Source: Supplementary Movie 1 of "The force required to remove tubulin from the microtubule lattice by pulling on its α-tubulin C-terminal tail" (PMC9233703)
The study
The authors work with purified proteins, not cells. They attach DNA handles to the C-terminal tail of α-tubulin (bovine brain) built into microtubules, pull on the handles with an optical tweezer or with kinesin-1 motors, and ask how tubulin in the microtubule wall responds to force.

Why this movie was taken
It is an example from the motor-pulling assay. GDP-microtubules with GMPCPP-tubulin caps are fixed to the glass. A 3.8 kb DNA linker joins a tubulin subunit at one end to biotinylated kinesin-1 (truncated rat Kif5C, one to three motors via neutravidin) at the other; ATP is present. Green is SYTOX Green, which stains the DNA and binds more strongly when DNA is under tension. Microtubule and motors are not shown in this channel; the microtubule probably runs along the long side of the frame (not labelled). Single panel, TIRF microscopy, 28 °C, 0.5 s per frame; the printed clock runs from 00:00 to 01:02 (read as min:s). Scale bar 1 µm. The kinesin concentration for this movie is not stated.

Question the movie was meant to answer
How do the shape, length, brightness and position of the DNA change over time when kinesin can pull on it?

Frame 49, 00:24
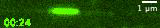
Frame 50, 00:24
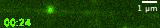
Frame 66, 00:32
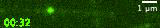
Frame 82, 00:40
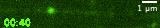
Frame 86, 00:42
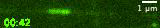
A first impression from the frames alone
A second SYTOX-positive particle moves in the same direction in a go-pause-go pattern. The notes do not mention it. In the sampled frames a compact spot covers about 1.4-1.5 µm between 00:25 and 00:28, roughly 0.4 µm/s. It then shifts only about 0.1-0.2 µm over some 10 s, advances about 0.3 µm again between 00:39 and 00:40, stops, and is no longer seen by 00:44. Its positions fall close to one straight, slightly tilted line, which suits a motor on a neighbouring microtubule better than diffusion. A very faint speck seems to sit at its starting place from about 00:16, so it may have been held before it began to move. It never forms a bright rod. If it is kinesin-carried DNA without tension, about 0.4 µm/s may be the ordinary speed in this chamber. The main coil's 0.4 µm/s after anchor loss would then need no special explanation, and long pauses would be normal here.

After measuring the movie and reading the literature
A second DNA-like spot runs, waits, runs again
A small, dim spot (one particle in one movie) leaves a fixed site, runs along a faint fixed line at about 0.6 micrometres per second, waits about 12 seconds and moves on out of the frame, which fits ordinary kinesin transport; the paper already shows other DNA coils that wait and then run.

What cannot be tested comes first. The microtubule, the motor and the full field are not in the files, and the finding is one spot in one movie. Kinesin, track and the cause of the pause are therefore inferred.

The spot itself is real. It is above anything the same search finds after it has gone (at least 39.7 against at most 28.5). It is present from the first frame, half cut by the frame edge, and holds still for about 25 s (scatter 0.024 µm). It then leaves, and nothing stays at the start site (19.4 grey levels before, 0.7 after). It runs at 0.57-0.62 µm/s, waits about 11 s while creeping slightly, jumps 0.35 µm, waits 2 s, and steps out of the side of the frame. None of its 35 later steps goes backwards by more than a pixel.

This fits a motor on a track. The positions lie on one line within 0.02 µm, over a faint fixed line present before arrival and after exit but absent from a control strip. Drift is excluded. The spot is compact where it can be measured; a fit that seemed to show stretching was misled by the static background. It is dimmer and narrower than the main coil, so it may be a fragment, or not DNA at all.

Two of the reader's inferences need narrowing. First, 0.4 µm/s is not shown to be the ordinary speed: 3 of 4 runs in the two movies go at about 0.6 and the main coil, at 0.40, is the slow one. Four runs cannot show that it is abnormal. Second, long pauses are not shown to be normal: 0 of 2 freed coils in movie 2 pause in view. Supplementary Fig. 5 does show two pieces of DNA that wait and then move, one waiting about 6 s and then running at roughly 0.6 µm/s, but at the site of release or breakage, not in mid-run. The main coil's stop is where its faint track fades, so a track end is likely.

The paper does not mention this spot, and its Fig. 5c crop seems to leave it out. Several DNA spots per field are expected. Pauses of seconds are known for kinesin-1: 7 of 61 single motors in PMC5347089. What is left as new is one unreported example. It is ordinary, and useful mainly as a correction to the 0.4 µm/s argument.

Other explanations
1. Non-DNA particle, aggregate or bleed-through from mScarlet-labelled kinesin: 0.15. For: dim, narrower than the coil, never seen stretched. Not testable in one green channel. Motion would still be kinesin on a microtubule.
2. Free diffusion of DNA or debris: 0.03. For: a diffuse blob appears at the opposite upper corner in frames 52-59, so loose material exists. Against: straight path, holds with 0.02-0.03 µm scatter, no backward steps over 1 px.
3. Unrelated specks at different places: 0.02. Against: followed frame by frame from 1 to 88.
4. Flow or stage drift: 0.02. Against: crossing streak and main anchor stay put.
5. Set off by the main linker's snap between frames 49 and 50, 1-1.5 s earlier: 0.03. The rod tip at x≈79 px is about 3 µm from the start site, beyond reach of a 3.8 kb linker; 3 snaps in 62 s make chance timing plausible (inference).
6. Pauses at gaps in the microtubule: not testable. Dips in the faint line near 136 and 144-148 px fall close to 8-px compression block edges.

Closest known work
Nearest: PMC9233703, the source (opened). Same: kinesin carries slack DNA, and two supplementary examples wait before running. Left as new: only one unreported spot with a pause between two runs.
PMC13384492 (opened passages): kinesins on DNA tethers; supplementary traces note pauses in motile segments and small speed changes. Differs: motor still tethered.
PMC5347089 (opened passages): 7 of 61 single kinesin-1 motors paused for at least 3 s, without preference for engineered defects; it says its authors' earlier work found that cargoes with more motors tended to pause at defects. Differs: no DNA cargo.
PMC6139881 (opened passages): spontaneous pauses of mean 0.12 s, made worse by crowding. Differs: about 100 times shorter.
PMC9545524 (opened passages): fast, slow and paused segments in kinesin-dynein pairs; the pauses come from dynein. Differs in cause.
PMC6904222 (abstract only): kinesin-1 teams and roadblocks.

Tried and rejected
Repeated frames: none. Drift: excluded. Diffusion: excluded by path and steps. Noise: same search after exit stays below the spot. Slight stretching during the pause (sx 3.1-3.3 px): an effect of the static background, gone after subtraction, while the same fit detects real stretching of the main linker. Rod at departure: none seen at frames 54-55, but frame 53 has 36 grey levels in the short span between start site and spot, where the two overlap, so it is not informative. Link to the main snap: too far. Pauses at line gaps: confounded by compression blocks. DNA length from brightness: unreliable because of cropping and saturation. Main coil as truly slow: 4 runs are too few.

